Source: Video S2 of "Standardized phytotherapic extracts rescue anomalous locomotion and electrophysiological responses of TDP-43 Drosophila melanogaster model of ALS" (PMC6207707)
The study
The authors use RNAi driven by D42-GAL4 to partially deplete TBPH, the fly homolog of TDP-43, in motoneurons. They call these flies TDP-43 mutants. They measure climbing, locomotor activity, sleep and flight-muscle (DLM) electrophysiology, with or without two plant extracts (Mucuna pruriens, Withania somnifera) in the food, and also test responses to the volatile anaesthetics diethyl ether and chloroform.

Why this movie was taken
It records the behaviour of a TDP-43 mutant fly, not treated with extract, after chloroform vapour. Companion videos cover ether, GAL4 control flies, Shaker (SH) flies and extract-treated flies. Single panel: one adult fly on a dark surface in ordinary colour light video, with no fluorescent marker. The dark patch beside the fly appears to be its shadow. Only males were used in the study; this fly's age is not stated. No label, clock or scale bar is seen in the frames supplied; frame interval and exposure time in the clip are not given. The file has 752 frames, about half of them duplicates. Identification rests on the caption and file number.

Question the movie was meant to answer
What does the fly's body do after chloroform exposure, does any part move, and if so, which parts and in what way over time?

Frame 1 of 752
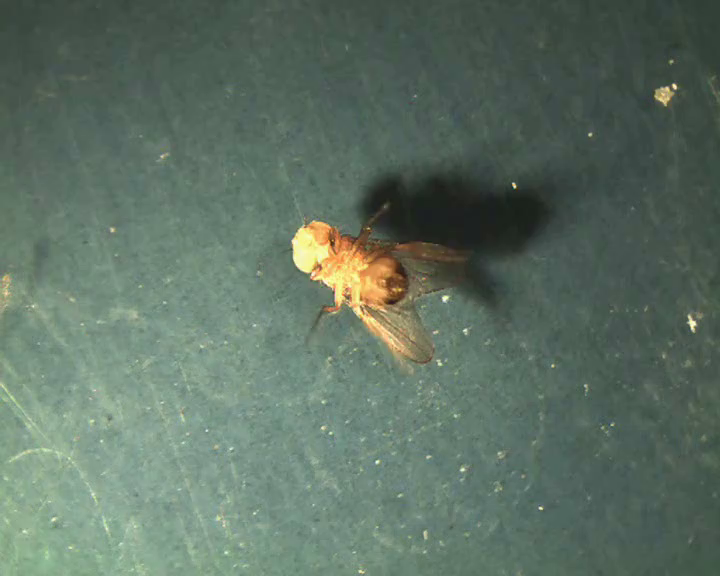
This adult male fly has lost its posture and lies ventral side up, with thorax, leg bases and dark-tipped abdomen exposed, the wings spread beneath and at least two legs splayed to opposite sides. That fits chloroform having suppressed the righting reflex, although a single frame cannot separate deep anaesthesia from weakness or incomplete recovery.

Normally, leg sensory neurons and brain commands drive circuits in the ventral nerve cord, whose motoneurons release glutamate onto leg muscles to produce coordinated stepping and righting. The wings are powered separately, by indirect flight muscles such as the DLMs and by small steering muscles. Here RNAi lowers TBPH, an RNA-binding protein, in motoneurons; in other fly studies, its loss disturbs neuromuscular synapses and locomotion, and in tbph mutant larvae motor-nerve bursts lose their rhythm and coordination [PMC5692131].

Volatile anaesthetics are known to depress central circuits, partly by enhancing inhibition, opening potassium channels and reducing transmitter release. With descending control dampened, abnormal motoneuron excitability may be unmasked: Shaker flies, lacking a repolarizing potassium current, classically shake their legs under ether. The test is whether this fly stays limp or makes involuntary movements. The far end of one splayed leg is blurred, and a pale smear reaches beyond the crisp edge of the wing near it, probably the raised end of a hind leg. Movement or defocus could blur both, so activity is not yet established.

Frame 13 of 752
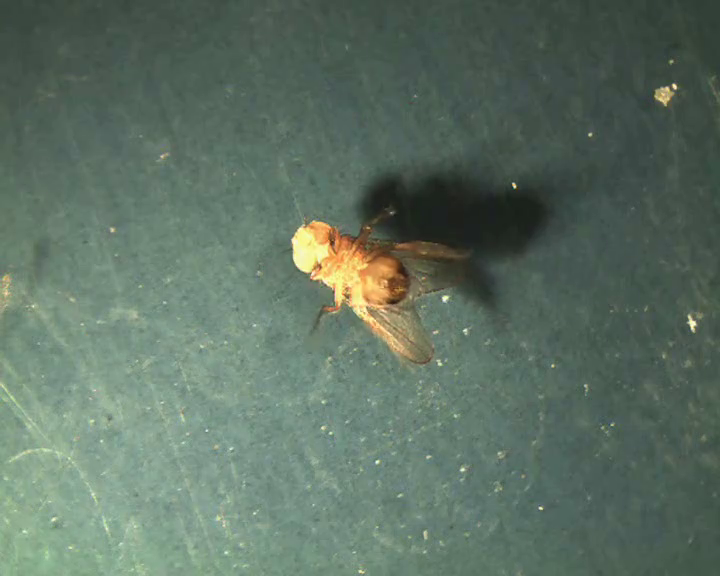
The fly's neuromuscular system is still active even though the righting reflex is absent: a hind leg, the leg beside the shadow and the abdomen all move within a few frames while the head and thorax stay almost in place. At about frame 11 the smear beyond the opposite wing's edge suddenly shrinks back and a pale segment shifts tailward over that wing's base, as though a hind leg flexes or swings tailward. At the same time the leg beside the shadow tilts about ten degrees tailward and looks bent at its tip, and from frame 9 the abdomen extends slightly tailward, probably through its body-wall muscles. The opposite splayed leg barely changes.

Fly tarsi contain no muscles of their own. Muscles higher in the leg bend them, partly through a long tendon to the claws, so small contractions could curl the tip without a step. Near-simultaneous onset in legs and abdomen makes motoneuron firing in several ventral-cord segments more likely than a draught or passive settling. None of it has reversed yet, so rhythmic shaking is not established, nor is any effect specific to TBPH loss.

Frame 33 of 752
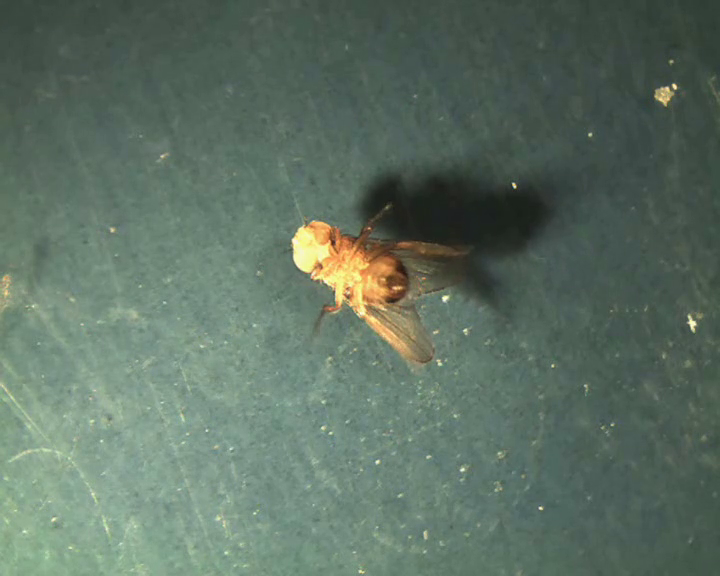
The fly's leg motor system is driving repeated, reversing movements, and the abdomen moves with it. The abdomen finishes its first tailward extension at frame 15 and snaps back by 17; it extends again at 29 and has returned by 33. The leg beside the shadow follows the same course: it tilts tailward to frame 15, swings to a more upright, foreshortened posture, tilts tailward and bends again at 29-31, then finishes upright and nearly straight. At frame 29 the opposite splayed leg also flicks its distal part tailward and comes back.

Such reversals weaken the earlier alternative of passive settling. They probably reflect brief bursts in ventral-cord motoneurons reaching thoracic and abdominal segments together, with release or opposing muscles making the return. The legs do not form a step cycle or push the body over, so this is twitching, with righting still absent. The near wing changes sheen but shows no beat. Two jerks 14 frames apart do not make a rhythm, and ordinary emergence from anaesthesia could also produce these movements without any TBPH-specific effect.

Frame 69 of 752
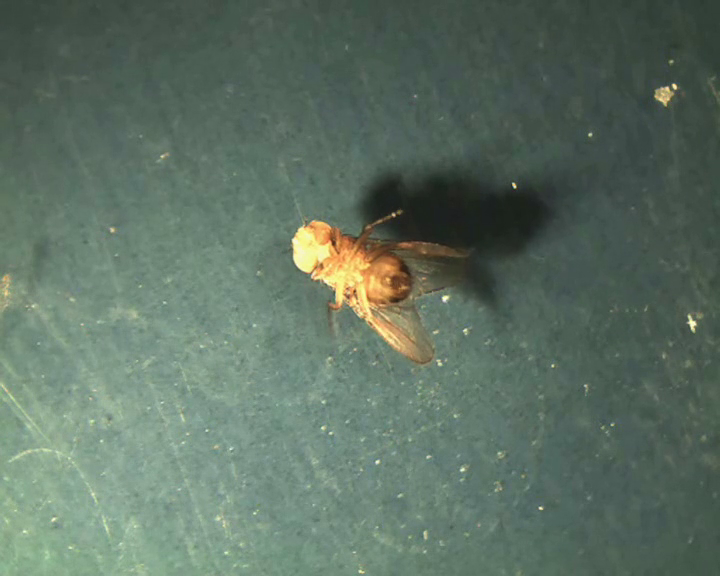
The fly's motor system fires two jerks in this interval, a small one and then a burst that involves both sides of the body. At frame 53 the opposite leg blurs and flicks tailward just as the abdomen extends, and both are back by 57. Then at 65 the abdomen extends and a hind leg shifts out over the near wing base; by 69 the leg beside the shadow swings tailward and straightens, and the opposite leg swings its distal part about twenty degrees tailward. The head shifts only very slightly.

This near-coincidence suggests shared drive to motoneurons in several ventral-cord segments, rather than isolated twitches in single leg muscles. A brief rise in hemolymph pressure from body-wall contraction could add to it, though it would less easily explain the leg joint movements. Because both legs swing the same way without lifting the body, it still serves neither stepping nor righting.

The shadow-side wing moves on its own schedule: at about frame 39 its leading edge drops suddenly toward the abdomen and then creeps back. A steering-muscle twitch or a slip of the wing could do this; it is not a beat. Nothing yet separates a TBPH effect from ordinary emergence.

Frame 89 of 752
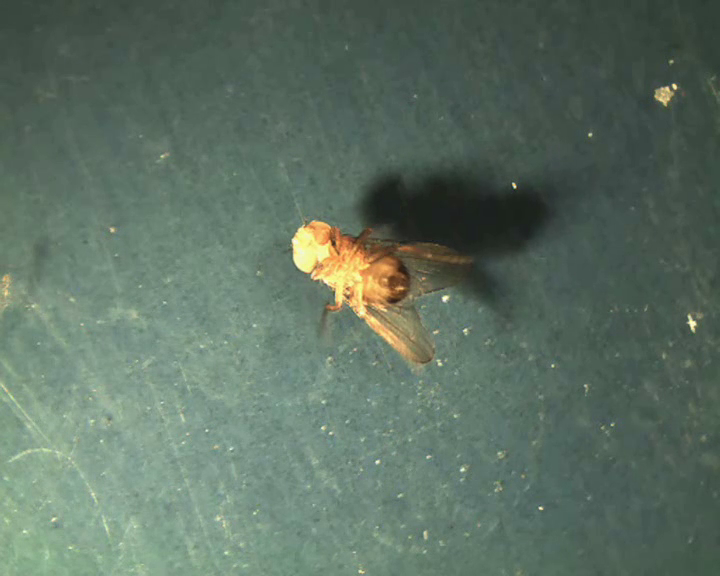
The leg motor system twitches twice more, once with the abdomen and once most strongly in a single leg. The opposite leg drifts back headward from the frame 69 swing, is thrown tailward again at 81-83 as the abdomen extends, and then returns headward as the abdomen draws in. The leg beside the shadow tilts only a few degrees in this jerk, so the two sides share drive unequally.

Between frames 87 and 89 the leg beside the shadow loses its visible distal length. A short stub stays sharp, while a faint blurred streak beyond it now points about twenty degrees further tailward. Its tibia has therefore swung tailward, probably flexing or lifting toward the camera as it does so; movement or defocus makes the far part faint. At the same moment the shadow-side wing shifts its leading edge toward the abdomen, either by its own steering muscles or because the leg disturbs it.

Fast movement from a nearly held posture fits a brief motoneuron burst better than slow relaxation. The thorax does not roll and the wings do not beat, so righting and flight remain absent; recurrence favours episodic twitching, with its cause still open.

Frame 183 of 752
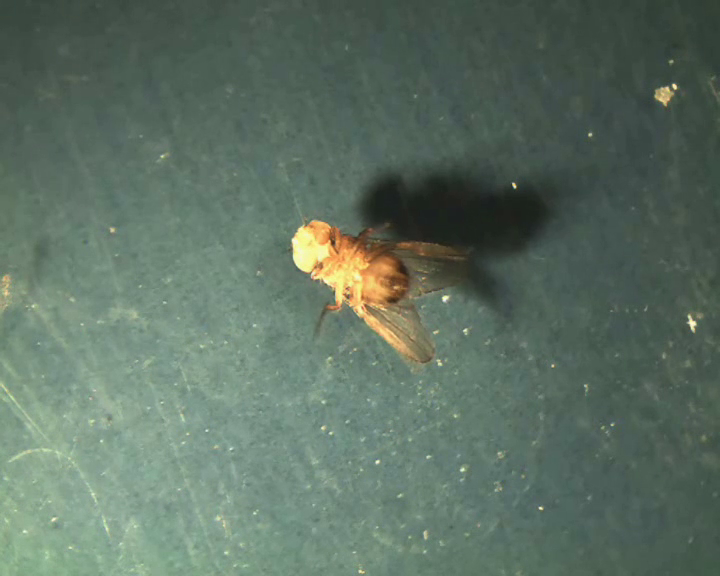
The fly's abdomen now jerks repeatedly, so the motor output is a series of recurring twitches rather than single bursts. It extends tailward and draws back about seven times, near frames 91, 101, 117, 129, 145, 163 and 181, each time briefly exposing more of its lighter ventral surface. The gaps of ten to eighteen frames are similar but not equal. Abdominal body-wall muscles are the likely source. Pumping that ventilates the tracheae or moves hemolymph could look similar, though legs join some jerks: the opposite leg sweeps tailward and blurs at about 129 and 145 in step with the abdomen.

The leg beside the shadow does not return to its earlier extended posture. Beyond the stub a faint, blurred distal part keeps pointing tailward, growing clearer and fainter by turns. The leg thus took a new posture at frame 89 and has held it, with small movements of its far end, by continued muscle tone or by resting there. The probable hind leg shifts abruptly over the opposite wing base at about 115, then drifts slowly back.

The head and thorax stay nearly in place and the wings show no beat, so this output still does not form a righting sequence. Continued motoneuron firing under suppressed coordination fits, but so does ordinary emergence from chloroform.

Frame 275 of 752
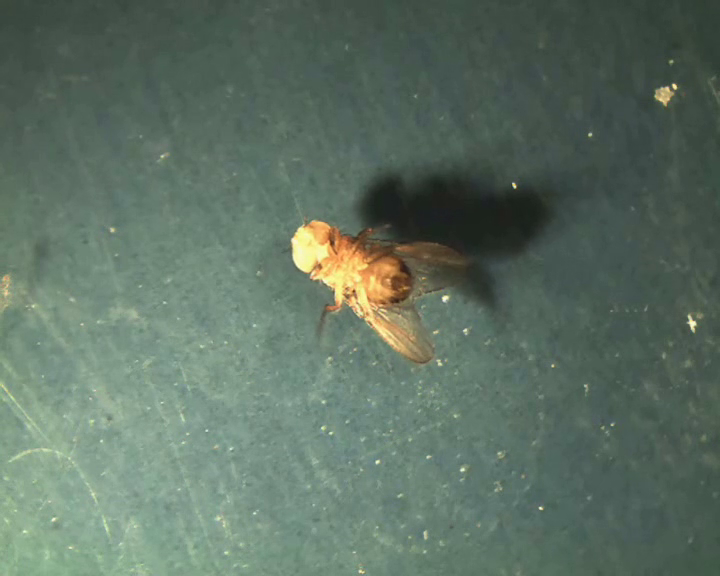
The fly's abdomen and opposite leg go on jerking together, and the shadow-side wing adds abrupt changes of posture. The abdomen extends and draws back about seven times, and in four cases the opposite leg throws its distal part tailward close to the same moment, at about frames 189, 213, 229 and 257; the 229 swing is the largest. At 213 and 229 both start in the same frame, which strengthens the case for shared thoracic and abdominal drive. Other abdominal jerks, such as 203 and 245, pass with little leg movement, so the legs are recruited only part of the time.

The shadow-side wing's leading edge drops suddenly toward the abdomen at about 199 and again at 263, leaving a broader, dimmer blade, and partly creeps back. Direct steering muscles or thoracic tension could do this, but the wing could also slip where it touches the surface or the body. Rhythmic DLM activity need not be involved. The probable hind leg jumps tailward near 191 and at 275, drifting back slowly between.

With head and thorax nearly fixed, righting is still absent, and partial emergence from chloroform remains as plausible as a TBPH effect.

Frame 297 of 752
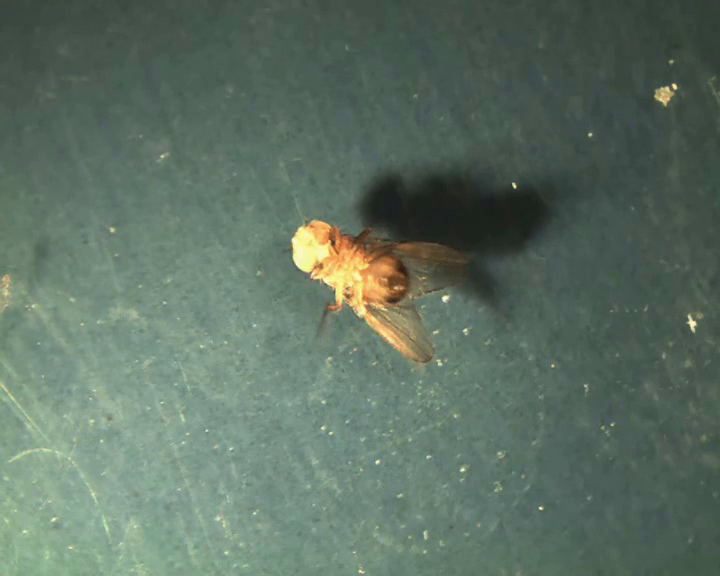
The fly's abdominal and leg muscles act together again in a single strong jerk. The hind leg thrown over the opposite wing base at frame 275-277 first slides slowly back until only a short stub shows by about 289. Then at 291-293 the abdomen extends sharply, showing more of its ventral surface, and the opposite leg swings its distal part tailward and blurs; both are on their way back by 297.

This pairing supports intermittent drive shared by thoracic and abdominal motoneurons. The hind leg behaves differently: it moves fast one way and slowly back, as a brief contraction followed by passive relaxation would.

The leg beside the shadow loses the faint tailward-pointing part beyond its stub by about 291, so it has probably flexed or lifted a little more, out of focus or behind the stub. The head and thorax make only tiny shifts and the wings do not beat. Chloroform probably still suppresses righting, and the movements remain unspecific to TBPH loss.

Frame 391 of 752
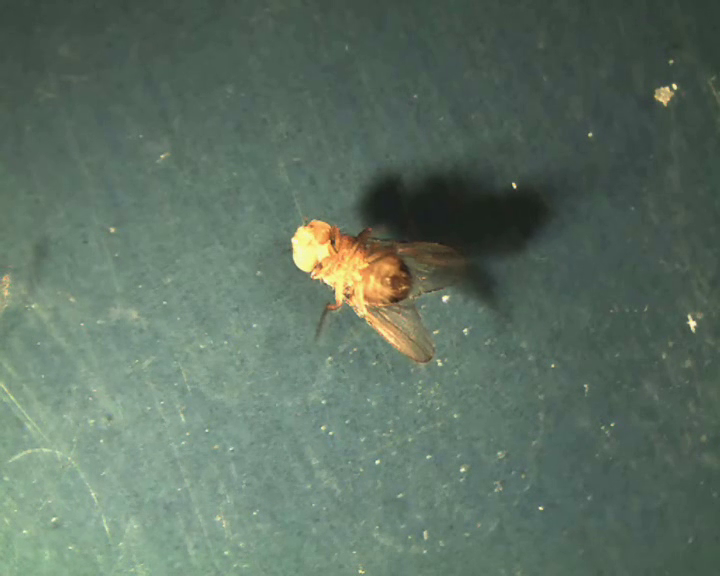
The fly's motor system now shows a held posture alongside recurring jerks. The leg beside the shadow stays a short stub with at most a faint trace beyond it. Continued flexor activity could hold it flexed or lifted, but once bent it might also rest there passively, so tonic firing is only a guess. The abdomen meanwhile extends and draws back seven or eight times, at intervals of roughly six to twenty frames, probably by body-wall contraction.

The opposite leg joins only some of these jerks. It swings its distal part tailward at about frames 353 and 375, fading almost out of view at 375-377 while its proximal bend stays sharp, and each swing comes within a few frames of an abdominal extension. The probable hind leg jumps tailward over the near wing base at 375 as well and then drifts back.

Right at the end, at about 385-387, the shadow-side wing's leading edge drops abruptly toward the abdomen, so the wing is displaced again by steering muscles, a slip, or a push from the body. This is not a wingbeat. Head and thorax remain nearly fixed, so chloroform probably still suppresses righting, without implicating TBPH loss.

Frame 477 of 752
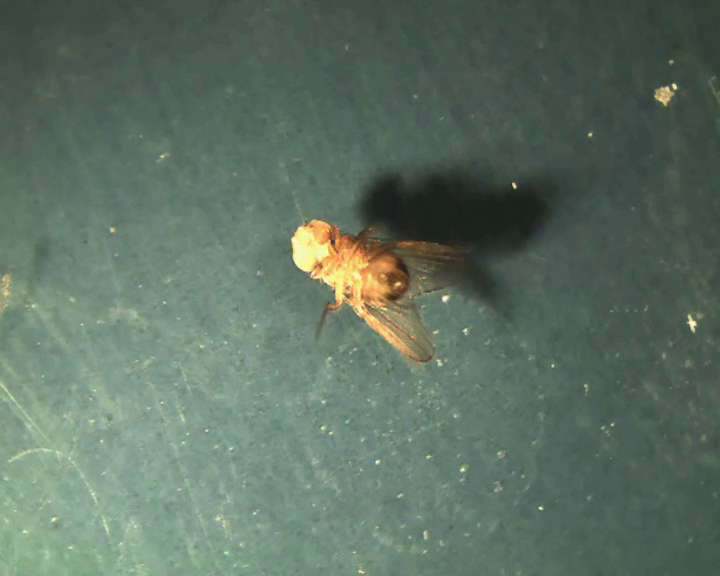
The fly's wing motor system now moves the shadow-side wing back and forth, so the displacement at the end of the last interval was not isolated. Its leading edge recovers by about frame 393, drops again near 421, then creeps back to a straighter, narrower edge by the end. The opposite wing ends with its blade more translucent and its veins clearer, perhaps from a smaller tilt. Fast drops followed by slower recoveries fit brief steering-muscle activity or a slipping wing. Both wings keep their folded-back position and resolvable edges, which argues against a full-amplitude flight stroke; DLM activity cannot be read from this.

The abdomen continues its jerks, about six between frames 401 and 469, and ends drawn in. The leg opposite the shadow swings its distal part clearly tailward at about 405, during one of them, but makes mostly small movements with the others, while the leg beside the shadow remains a stub. Abdominal motoneurons are therefore active more often than those of this leg. Motor output continues across legs, wing and abdomen without righting, with no evidence yet that TBPH loss causes it.

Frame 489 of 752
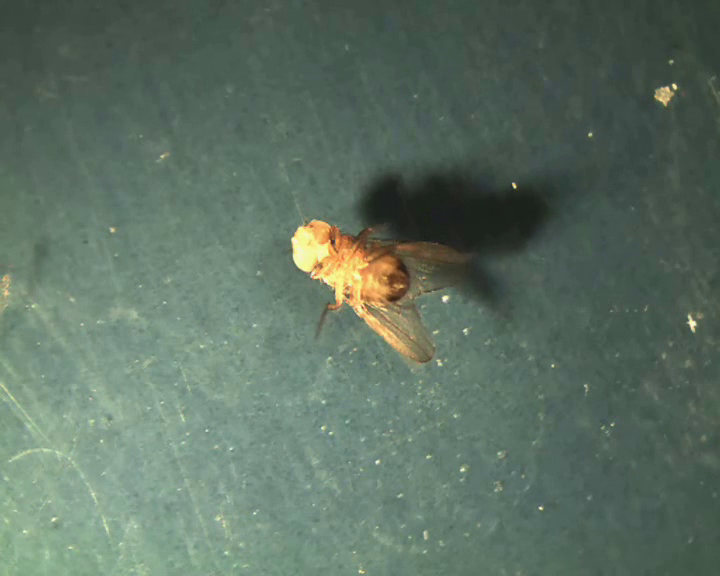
The shadow-side wing drops out of its tilted posture almost at once and then mostly holds, which fits a brief contraction followed by release better than the start of a wingbeat. Its straight, narrow leading edge gives way early to a more curved, broader blade, and the wing's cast shadow changes with it. The steering muscles or thoracic tension behind the tilt have probably relaxed, letting the elastic hinge return the wing, although an opposing muscle could also do this.

The abdomen shifts its tip in small steps over the same interval and ends with the dark end facing the camera less, so changing pressure on the wing base remains possible. The leg beside the shadow shows a faint extension beyond its stub at the end, perhaps slight re-extension. The opposite leg barely moves. Motor output is therefore local and low, with righting still absent and no sign that distinguishes TBPH loss from chloroform alone.

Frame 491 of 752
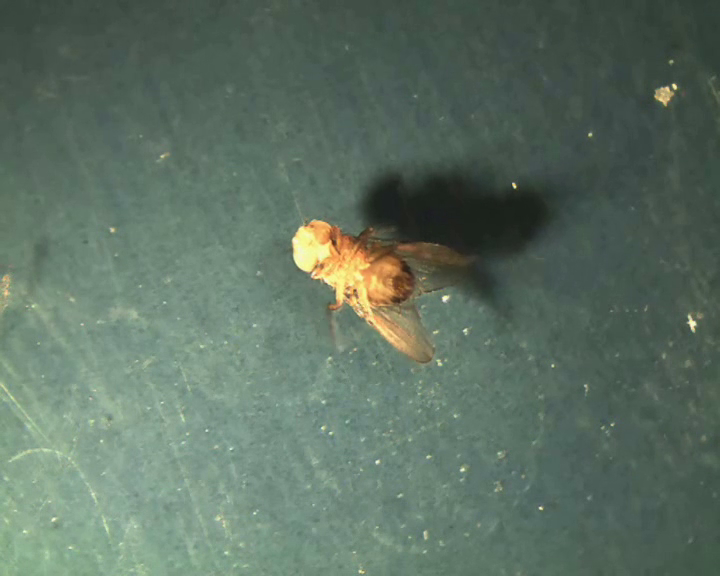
The fly's motor system breaks the quiet of the last interval with one of its strongest twitches, involving leg and abdomen together. Over just two frames the leg opposite the shadow swings its distal part about fifteen degrees tailward and smears to a faint streak, while its proximal bend stays sharp. That local blur means the tibia and tarsus were moving fast during the exposure. The pale segment over the nearby wing base, probably a hind leg, shifts tailward too, and the abdomen extends tailward and shows more of its lighter ventral surface.

This repeats the pairing seen in earlier jerks at larger size and supports a brief shared burst in thoracic and abdominal motoneurons, although the abdomen could passively shift the hind leg. The leg beside the shadow changes little beyond its faint extension, so recruitment is again one-sided. The head and thorax shift only slightly tailward, and the shadow-side wing largely holds: a jerk, not righting or flight. One twitch cannot separate TBPH loss from chloroform's own effects.

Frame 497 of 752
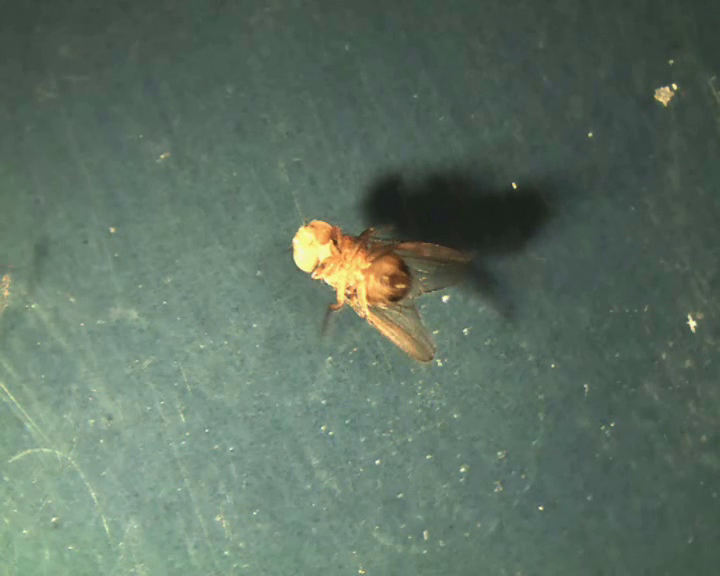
The fly's leg and abdomen partly reverse the jerk within a few frames, so it was a brief twitch rather than the start of a new posture. The leg opposite the shadow swings its distal part back headward, almost vanishing as a smear at first, then holding a darker but still blurred position a little tailward of where it began. Opposing leg muscles or elastic recoil could produce this return. The abdomen draws in more slowly, reaching its earlier position by the end, probably as body-wall muscle tone falls.

The twitch also rocks the whole body. Thorax and head slip tailward, reaching their largest displacement of the clip so far at frame 497, yet the thorax moves only about two per cent of the body's length. Force from the legs and abdomen has thus reached the ground without turning the fly over. Both wings shift with it: the blade opposite the shadow appears tilted, with a brighter front strip and a clearer rear, and the shadow-side wing shows a crisper leading edge. Part of this could be carried by the body; neither wing shows a beat.

The leg beside the shadow changes little, so recruitment remains uneven and righting absent, with TBPH loss and chloroform still not separable.

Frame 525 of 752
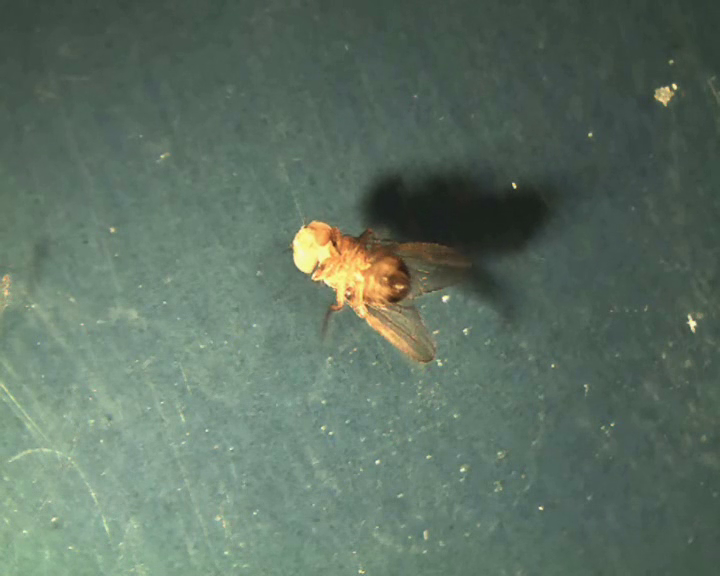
The fly's motor system fires the leg-and-abdomen jerk again, so the frame 491 twitch belongs to a recurring motor pattern. After a small abdominal extension near frame 501, the leg opposite the shadow swings tailward and smears almost out of view distally at 509-511, just as the abdomen extends strongly, turns its dark tip away and shows more ventral surface. The abdomen is back by 517, while the leg returns only part way and rests slightly tailward; its proximal bend stays put. Same-frame onset again points to a shared burst in thoracic and abdominal motoneurons. The gap of about twenty frames lies within the spread of earlier ones, so the timing is loose rather than metronomic.

The pale segment over the nearby wing base, probably a hind leg, ends shorter, perhaps flexed. The shadow-side wing briefly sharpens its leading edge, then at about 523-525 drops abruptly into a broader, dimmer blade, without a matching leg or abdominal jerk, so the wing can move independently. The leg beside the shadow loses its faint extension. The thorax stays slightly displaced but does not roll: righting is still absent, and TBPH loss remains inseparable from chloroform's own effects.

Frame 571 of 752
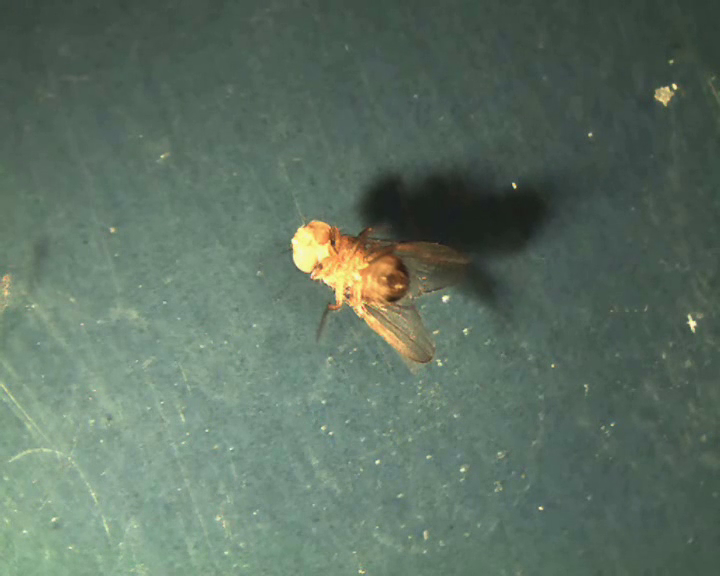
The fly's motor system gives one more abdominal jerk and then goes quiet for the longest stretch so far. At about frame 535 the abdomen extends briefly and draws back, with little leg movement. From about 545 onward neither abdomen nor leg jerks again. The leg opposite the shadow instead drifts its distal part slightly headward and becomes clearer, and the head and thorax creep back to where they lay before the frame 491 twitch. Slow, smooth recovery of this kind fits passive relaxation better than active muscle.

The leg beside the shadow gradually shows slightly more length beyond its stub, so its flexion or lift is partly relaxing or being opposed by extensors. The shadow-side wing, still dimmed by its last drop, settles with a more curved leading edge and a shorter cast shadow. A faint second outline appears beyond the opposite wing's tip; because the blade edge stays crisp, it is not good evidence of wing vibration.

A pause after many jerks ten to twenty frames apart weakens any simple pacemaker, and shows that the drive can switch off without posture returning. Righting remains absent, with the cause unresolved.

